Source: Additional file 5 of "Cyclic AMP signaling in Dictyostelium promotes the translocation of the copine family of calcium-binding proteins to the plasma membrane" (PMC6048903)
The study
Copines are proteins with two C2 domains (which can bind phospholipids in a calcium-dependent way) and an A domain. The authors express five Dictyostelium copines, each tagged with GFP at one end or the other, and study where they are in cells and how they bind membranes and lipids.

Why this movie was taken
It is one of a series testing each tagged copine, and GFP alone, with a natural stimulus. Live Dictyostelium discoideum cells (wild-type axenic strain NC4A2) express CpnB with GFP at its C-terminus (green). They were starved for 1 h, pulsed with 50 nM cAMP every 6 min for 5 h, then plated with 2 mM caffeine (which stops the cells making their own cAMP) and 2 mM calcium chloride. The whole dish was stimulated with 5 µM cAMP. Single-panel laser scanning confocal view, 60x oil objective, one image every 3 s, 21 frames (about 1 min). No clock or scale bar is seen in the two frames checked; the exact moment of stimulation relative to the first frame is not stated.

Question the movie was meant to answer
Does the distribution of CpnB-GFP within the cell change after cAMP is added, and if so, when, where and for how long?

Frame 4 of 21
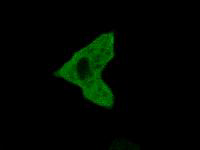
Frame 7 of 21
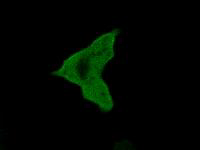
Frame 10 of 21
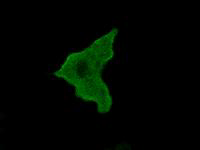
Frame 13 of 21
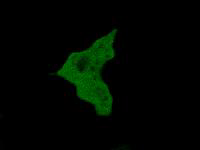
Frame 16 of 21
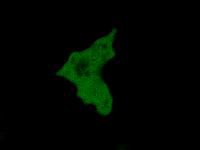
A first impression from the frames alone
CpnB-GFP binds the plasma membrane once, for about 15 s, and then lets go. Seen in frames: the cytosol is nearly even in frames 1-6, an edge signal rises in frame 7, peaks in frames 8-10, is weak by frame 12 and does not return. The earlier notes found that the cytosol dipped and recovered while the whole-cell signal stayed level. Established knowledge: C2 domains can bind acidic lipid when calcium rises, and cAMP raises calcium in these cells. Inference: this is a single calcium-driven docking event. The quick end is notable because cAMP should still be present, so either the calcium signal adapts or CpnB release has its own limit.

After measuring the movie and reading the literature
CpnB visits the cell edge once, briefly
In both CpnB films opened (one cell each), a fluorescent protein that can bind calcium moved from the inside of an amoeba to its outer membrane for roughly 12 to 18 seconds after the signal cAMP and then went back, as the source paper already reports and plots.

First, what is missing. Calcium was not measured in this movie, and there is no cAMP run without calcium, with a C2 mutant, with buffer only or with a membrane dye. The cause of the event, and of its end, is therefore inferred.

What is seen: CpnB-GFP starts evenly spread in one cell, forms a patchy rim at the plasma membrane and loses it. The rim-to-cytosol ratio is 1.03-1.08 before, 1.14-1.20 in frames 8-11 and 0.99-1.04 from frame 14. Frames 8-11 stand clear of baseline (z 4-8); frames 7 and 12 do not (z 1.2 and 0.7). The visit is thus securely about 12 s, and 15-18 s if the weak ends are counted. The cytosol dips to 76 and returns only to 81-82, and it was already sinking before. Total signal is level through frame 15.

Counts: 2 of 2 CpnB movies show one visit, with the tag at either end. CpnF-GFP shows one too, later. CpnA-GFP is ambiguous. GFP-CpnA shows none by measure or by eye, against its file title but in line with the authors' remark that CpnA responses are often not seen. GFP alone shows none in one cell, though its outline also changes. The claim is therefore about CpnB, not all copines.

The best explanation is reversible calcium-driven binding. CpnB goes to membranes with ionophore and calcium but not EGTA, pellets almost fully with calcium and binds acidic lipids. Against it, about 40% pellets without calcium, and the rim peaks at 21-27 s on the figure's clock, late for a calcium rise said to end by 19-25 s, unless early frames precede the dose. The GCaMP3 study allows more time, with a peak near 12 s and return within 50 s. The first reader found the quick end notable because cAMP persists; but the calcium signal is itself brief under uniform cAMP, so the end needs no special cause. A release limit of CpnB's own remains untested.

This is in the source paper. Fig. 3 prints this same cell at 0, 21 and 39 s, Fig. 4 plots times and size, the text gives an 18 s stay, and the Discussion invokes the calcium transient and calls the result 'not unexpected'. A short CpnA visit was known from 2005. Only the frame-by-frame curve and total-signal check are added.

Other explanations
(1) Optical edge effect from shape or focus change: 0.04. For: the cell area grows about 4-6% during the event and there is no membrane dye. Against: GFP alone, whose area also rises about 7-10%, shows no rim; total signal is level. Only one GFP cell. (2) End set by something other than calcium, such as lipid change or CpnB's own unbinding: 0.15. For: late peak on the figure clock; 40% calcium-independent binding; the authors suggest lipid preference may set timing for CpnC and CpnF. Against: CpnB's published mean off time of about 27.6 s is close to the reported calcium end. (3) Spontaneous calcium event not caused by the dose: 0.05. For: GFP-CpnA did this without added cAMP in 1-4 of 100 starved cells; no buffer-only run is shown; only responding cells were timed. Against: similar timing in both CpnB movies; caffeine present.

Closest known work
Nearest: PMC6048903 (opened; the source): same protein, cell, event, duration and calcium explanation. Left as new: only a frame-by-frame curve and a level total signal. PMC1327671 (opened passages): GFP-CpnA at the membrane for about 1-10 s in a few starved cells, sometimes repeating; different copine, and no response to added cAMP. PMC13696953 (opened passages): GCaMP3 shows a transient calcium rise to uniform cAMP that needs external calcium, and IplA by its abstract; no copine. PMC555532: only its search abstract was used, as a keyword look inside returned no match; iplA-null cells lack the cAMP-induced calcium transient.

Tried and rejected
Edge artefact: tested with the GFP-only movie and three mask thresholds; not supported. Bleaching or repeated frames: total signal level through the event, no duplicates. Second late visit: none through frame 21. CpnA-GFP late rise (1.21-1.47, frames 19-20): not counted, the cell has dimmed to 44% and broken into noise; its second bump (1.14, frame 9) is not interpretable. CpnA-GFP also starts high (1.13) with 22, 17 and 4 saturated pixels in frames 1-3. GFP-CpnA: a negative that stands by measure and by eye. My earlier baseline range for the outline share (0.08-0.24) widens to 0.08-0.30 with another mask.

